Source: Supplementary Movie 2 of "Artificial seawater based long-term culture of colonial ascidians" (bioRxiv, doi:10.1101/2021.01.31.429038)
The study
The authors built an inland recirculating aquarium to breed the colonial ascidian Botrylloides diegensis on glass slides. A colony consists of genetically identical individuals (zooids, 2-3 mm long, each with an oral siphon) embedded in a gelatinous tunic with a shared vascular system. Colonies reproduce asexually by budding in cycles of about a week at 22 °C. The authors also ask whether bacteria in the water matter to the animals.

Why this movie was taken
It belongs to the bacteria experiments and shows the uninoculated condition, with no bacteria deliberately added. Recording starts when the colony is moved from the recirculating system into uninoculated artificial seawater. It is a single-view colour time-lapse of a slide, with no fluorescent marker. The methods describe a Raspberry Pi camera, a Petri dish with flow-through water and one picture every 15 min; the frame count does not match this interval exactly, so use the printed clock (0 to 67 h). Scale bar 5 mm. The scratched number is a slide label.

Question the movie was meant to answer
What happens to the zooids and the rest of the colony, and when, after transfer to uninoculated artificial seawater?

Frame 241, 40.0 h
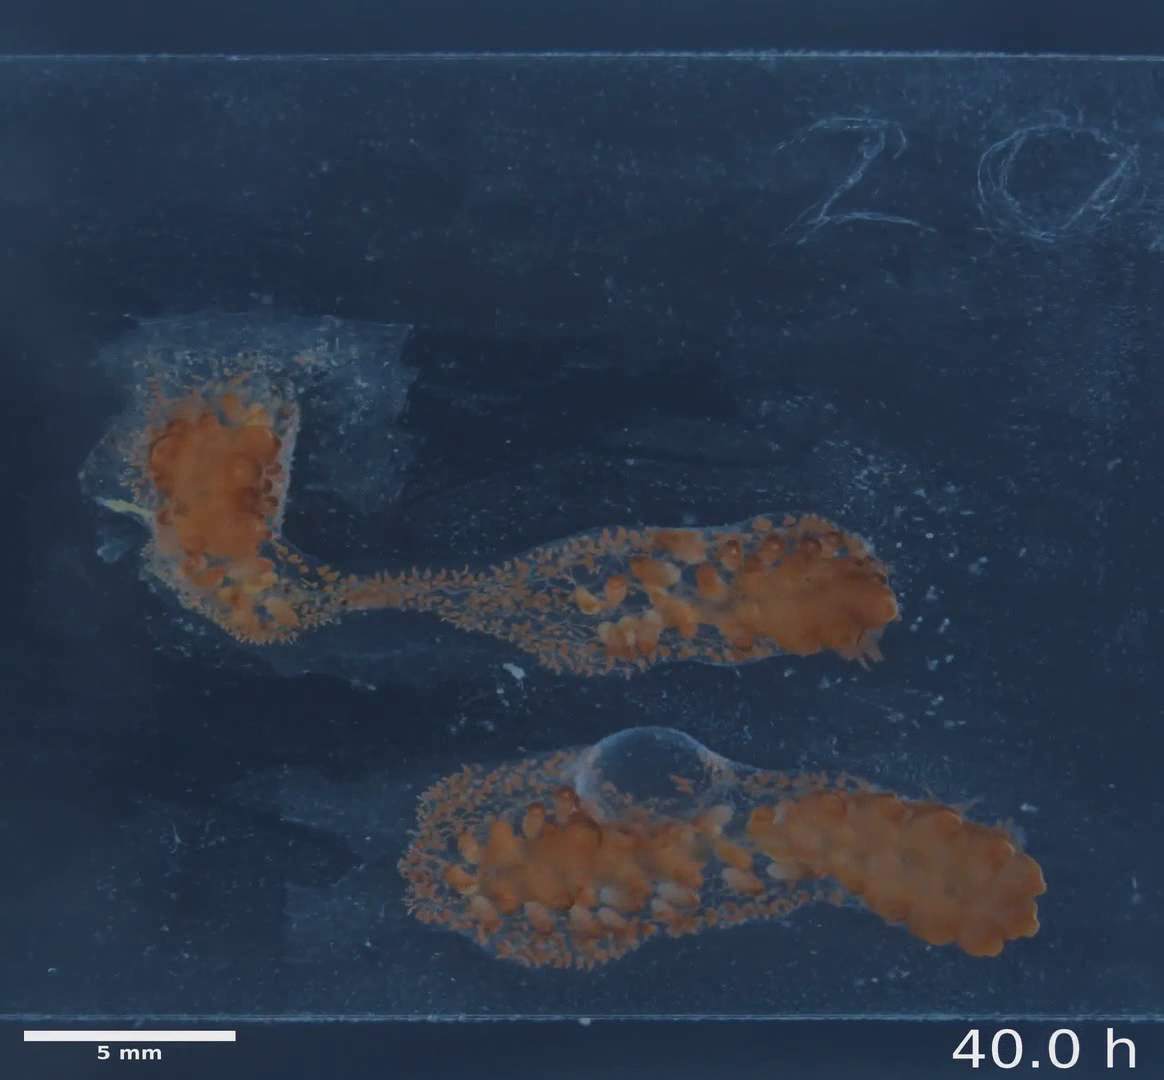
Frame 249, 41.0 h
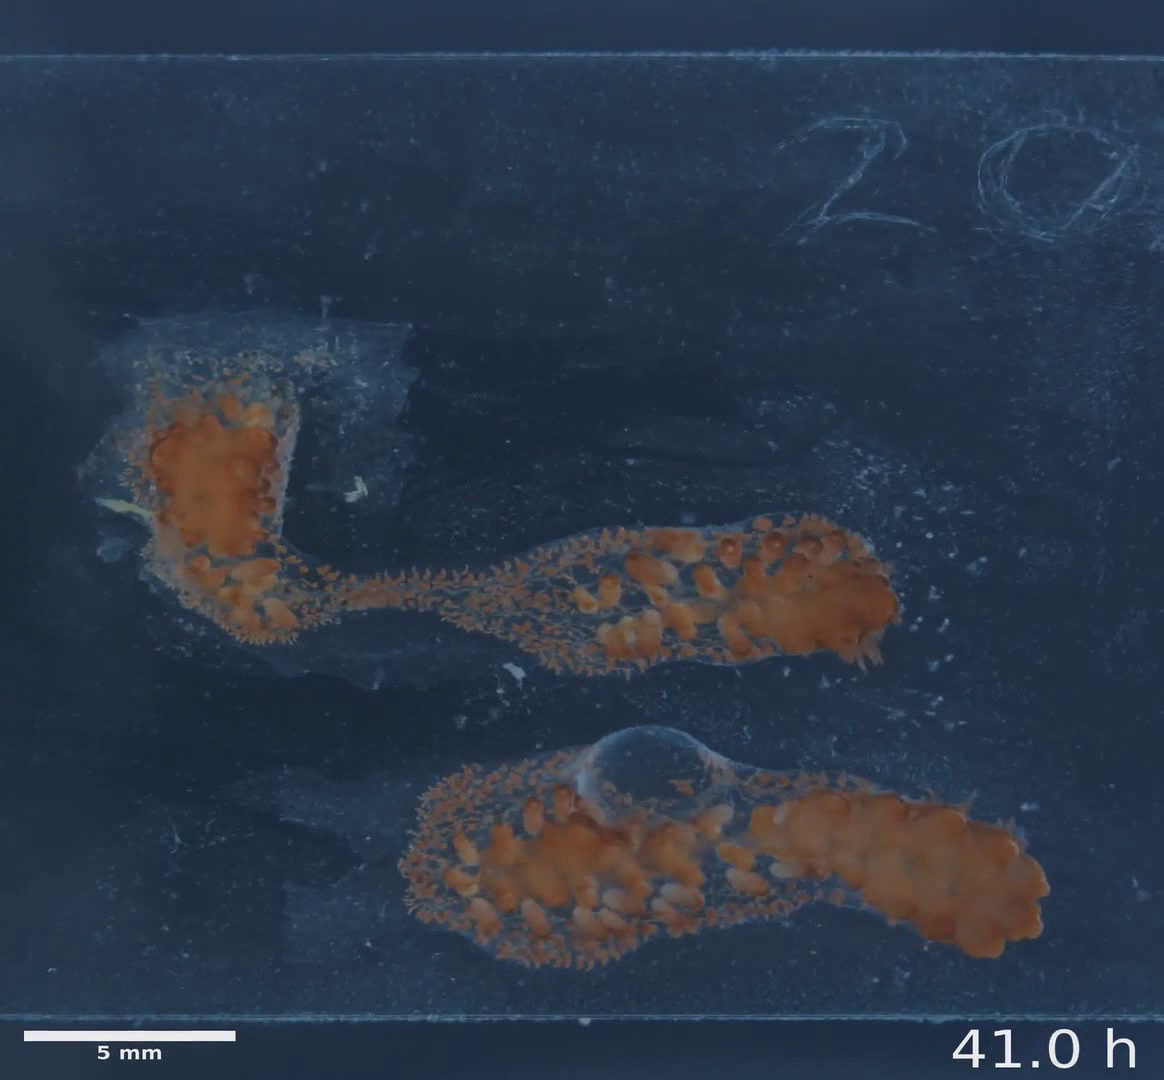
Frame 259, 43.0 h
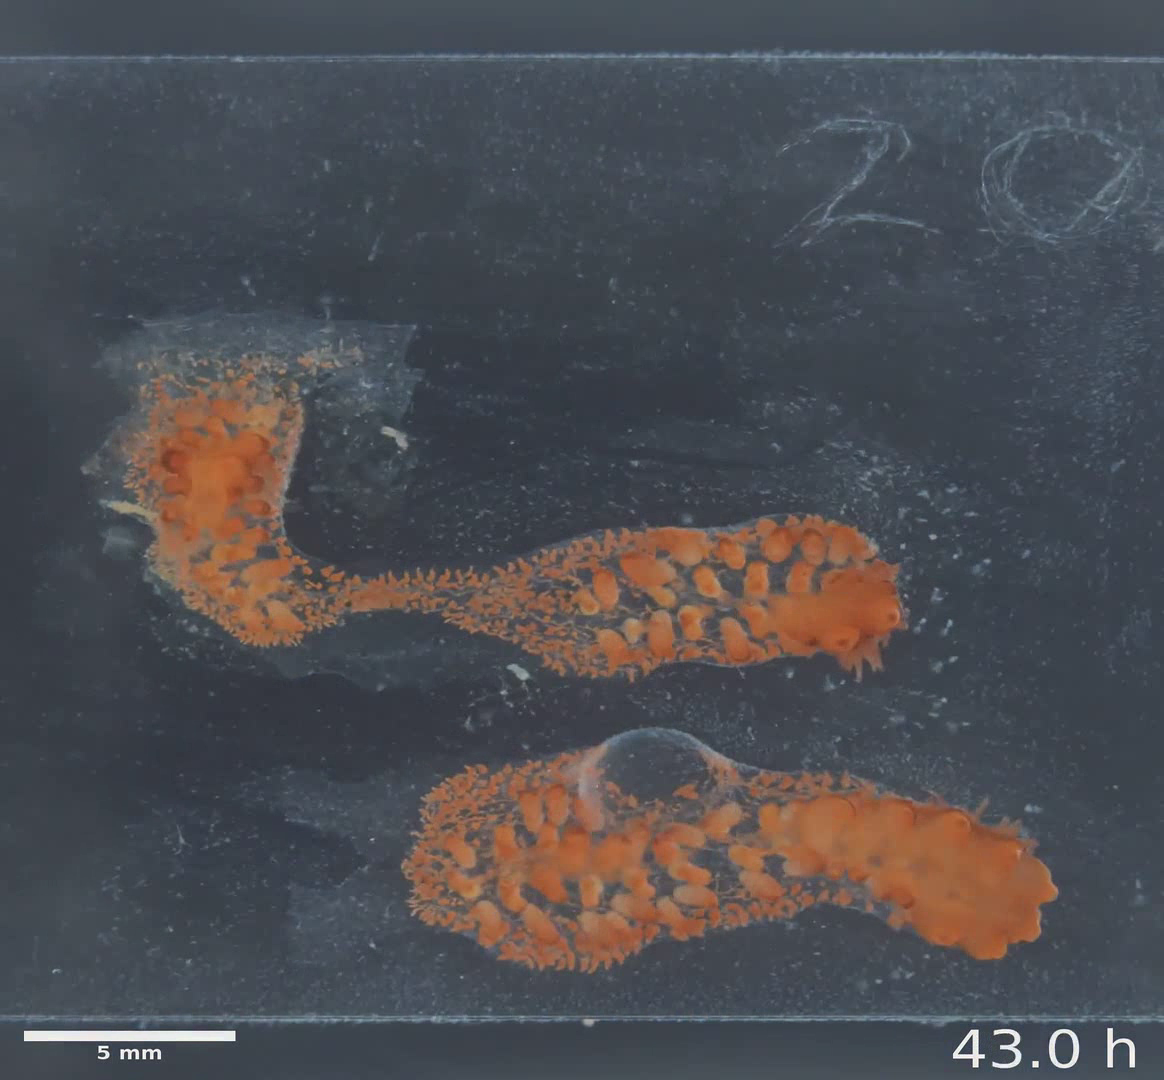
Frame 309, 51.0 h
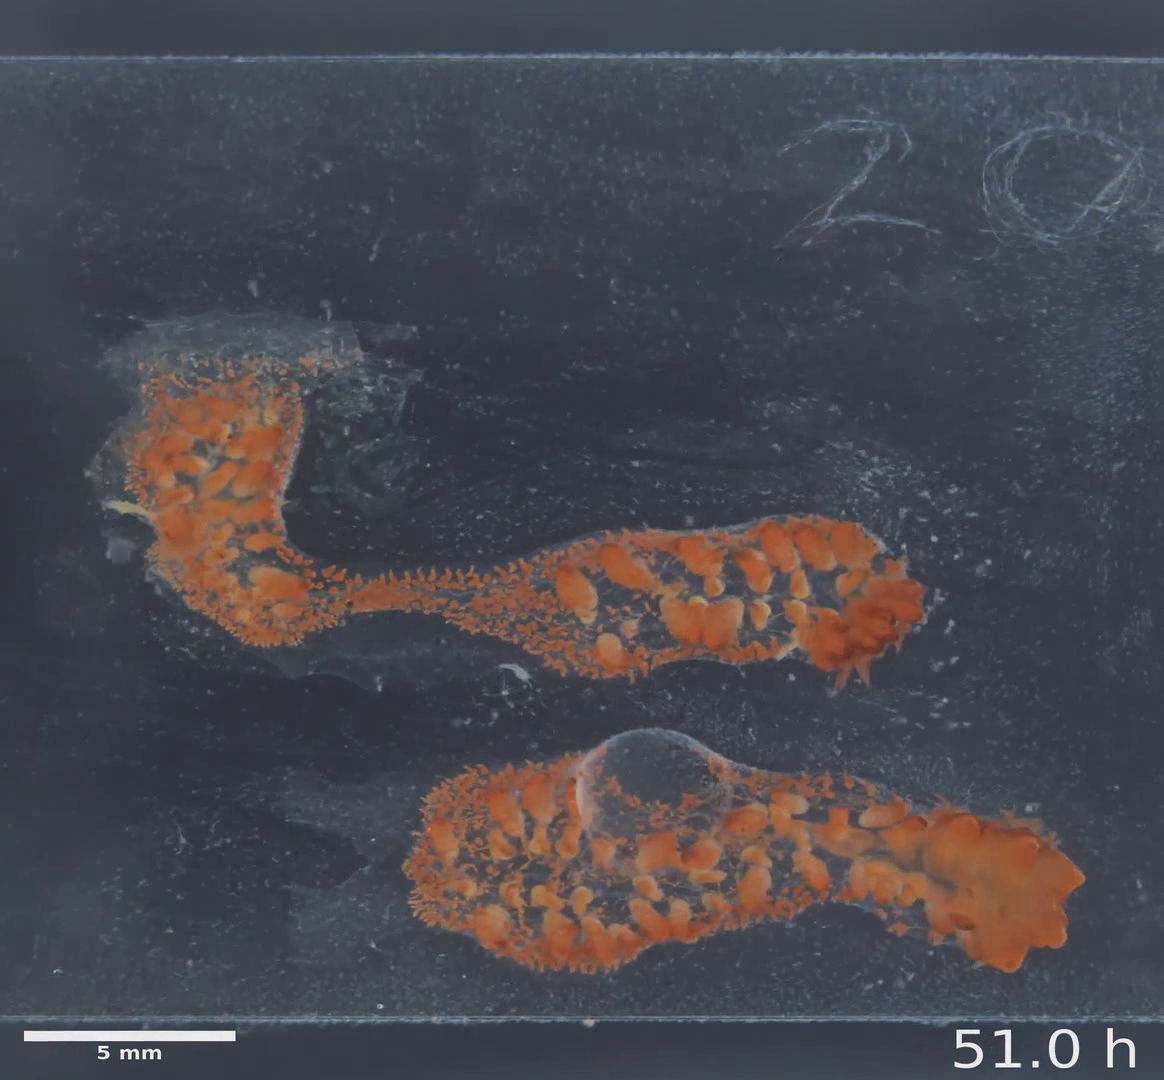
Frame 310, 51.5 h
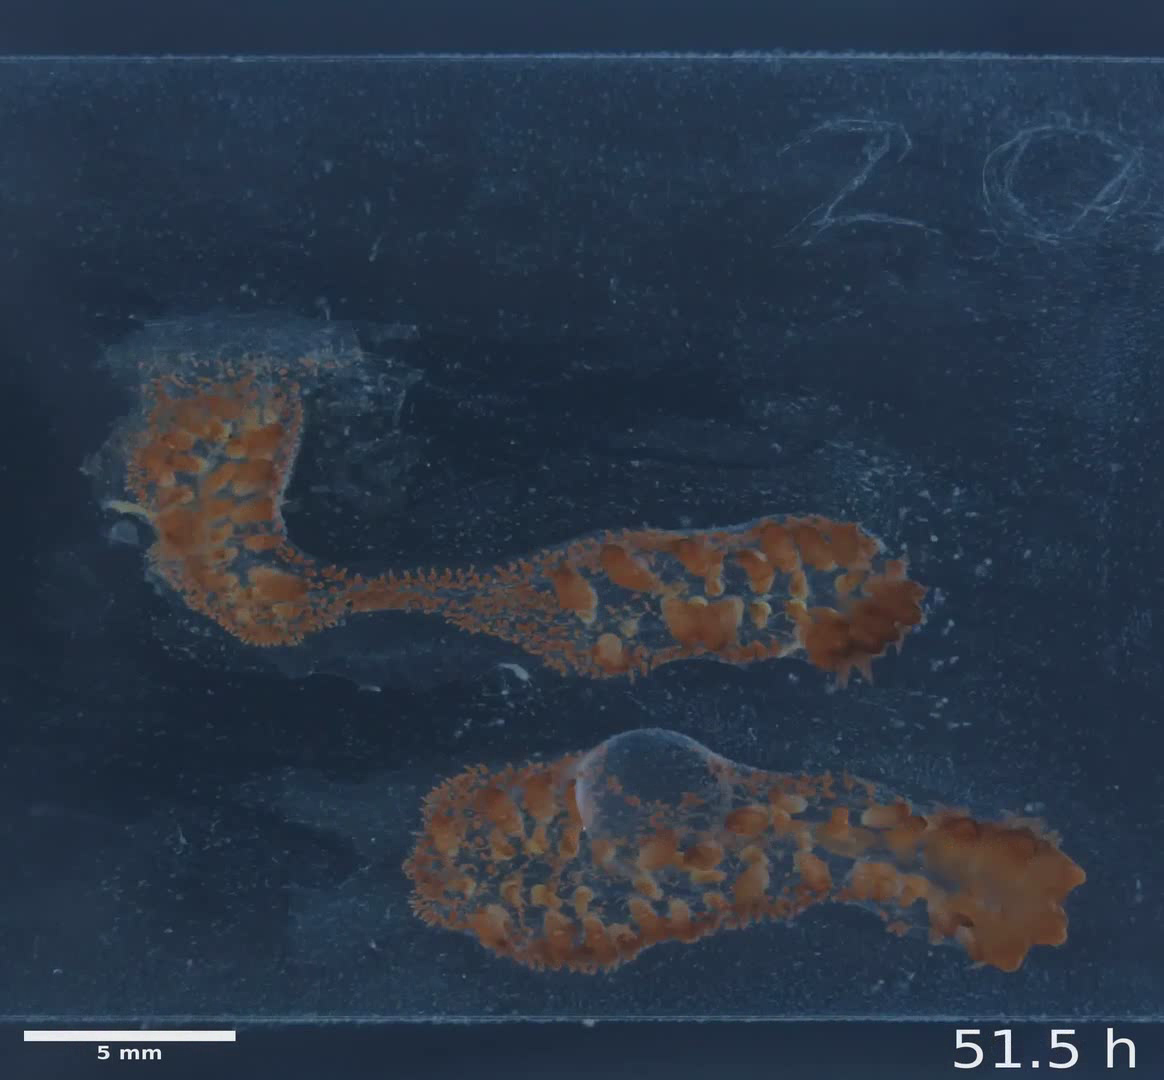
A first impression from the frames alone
A pale, elongated, millimetre-scale object moves around the regressing curved group for several hours, then is gone. Seen: a pale streak roughly 0.5-1 mm long is absent at 40 h. It lies beside the curved group at 41-43 h, by the hazy tunic edge at 44 h, and back beside the group at 46-48 h, and is gone at 50 h. By eye it shifts by up to 2-3 mm between sampled times and changes orientation, while neighbouring slide marks hold still. The notes never mention it. Inference: it could be a small grazing or scavenging animal (flatworm, annelid or crustacean) drawn to dying tissue. If so, 'uninoculated' water does not mean the colony is alone, and the curved group, which fares worst, had a visitor. A drifting faecal strand, mucus or shed tunic carried by the flow is equally possible, and nothing shows that it damaged the colony.

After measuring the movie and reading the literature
A bendable pale visitor, and film lost nearby
In this one movie a pale, bendable object just under a millimetre long wandered for seven and a half hours over a hazy film beside a sea-squirt colony, and about half of that film was lost in the same hours; a small grazing animal is the likeliest cause, but a piece of film peeling off in the current is not excluded.

What speaks against the boldest reading comes first. If an animal grazed the film, loss should follow its path. Loss time does follow the first recorded pass (rho 0.85, 23 tiles), but follows height in the image just as well (rho -0.86). With height controlled, the object adds nothing (partial r 0.15, p=0.50). Film was also lost beyond 0.5 mm from every recorded position (45%, against 61% nearer). A film peeling from bottom to top would look the same. Grazing is therefore an inference, not a result.

The object itself is real. The movie holds 135 distinct pictures half an hour apart, each repeated three times. The object is absent at 40 h, appears at 40.5 h beside the curved group, is present in 16 of 16 consecutive pictures until 48 h, then is gone. It is mostly 0.7-1.0 mm long and pale, and is straight, bent or split-looking in different pictures. Between pictures it moves a median 0.65 mm; its path is at least 10.6 mm for a net 1.8 mm, with 7 of 14 turns nearly reversals. A whole-movie search found no comparable object moving on the slide, though one on tissue could be missed.

The film loss is also real. Under matched light about 5.5 of 10 mm2 of haze darkened across the visit, against 0.11 mm2 earlier and 0.09 mm2 in each control area. All 16 positions lay on that haze. In 22 of 23 tiles passed by the object, loss was not dated before its first pass; five of these are limited by the light change.

A living animal remains the likeliest explanation (about 0.65), because the object bends, reverses, stays on the patch and does not grow as film disappears. A curl of loosened film is the main rival (0.25); drifting faeces or mucus comes next. Half-hourly pictures show neither locomotion nor feeding. Faster imaging or sampling would decide.

The first reader's idea of a scavenger drawn to dying tissue is unsupported. The object's centre stayed at least 1.6 mm from the main tissue and 0.7 mm from any orange tissue, and zooid loss had already begun.

The parts of the paper read, Fig. 5 and S5-S6 do not show it. The companion data paper does not describe it in the part read. A harpacticoid paper makes a small crawling grazer plausible without identifying ours. Movie 1 cannot test repetition. This is one event in one dish: a modest caution about what else 'uninoculated' water may hold.

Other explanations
1. A loosened piece of the film curls, is moved by flow while a peeling front runs up the patch, then washes away (about 0.25). For: loss sweeps from low to high and object position adds nothing once height is controlled; loss extends away from the track; object and film loss share place and hours; another pale flap left of the colony moves in the current. Against: the object appears at full size in one half-hour over film still largely intact; no growth as 5.5 mm2 is lost; many reversals.
2. Faecal strand, mucus or food clot drifting (about 0.09). For: pale, bendable; the colony is fed. Against: stays on one 1.4 x 3.9 mm patch for 7.5 h; does not by itself explain film loss. The yellowish strand at the colony's left edge stays in place, so is not the source.
3. Imaging artefact (about 0.01). Light change (f250) and slide jumps (f255, f261) follow its arrival; matched-light comparisons agree. Averaging of pictures within half an hour is not fully excluded and could create forked shapes; no ghosting was seen at the jumps (0.95-0.98, synthetic blend 0.86).

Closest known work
PMC8449185 (opened, first 12,000 of 15,194 characters; keyword check): the same laboratory's data, including adult counts in uninoculated and inoculated water and brush-cleaning of colonies. Same experiment type; no visitor or film described. PMC13725759 (opened by passages): the benthic harpacticoid Tigriopus californicus, prosome about 0.5 mm, hop-and-sink movement; states that harpacticoids are mainly bottom-dwelling, have appendages suited to crawling, and that many are grazers. This makes a candidate plausible; it has no ascidian colony or film clearing, and our object is not identified as a copepod. PMC3447337 (not opened): feeding assays with Antarctic ascidians, starfish and amphipods. PMC7199361 (not opened): aquatic rack. Left as new: only this single occurrence beside a cultured Botrylloides colony.

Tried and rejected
My own stronger reading, that film loss follows the object's path closely enough to show grazing, was tested and withdrawn: the link vanishes once height in the image is controlled. First transient search failed (2004 drift hits), replaced in a check. Unregistered long-gap correlations were invalid because the slide jumped at f255; repeated registered. A second visitor at lower left: its change coincides with slide jumps. The fixed flap and strand left of the group as sources: both stay. Attraction to dying tissue: unsupported.

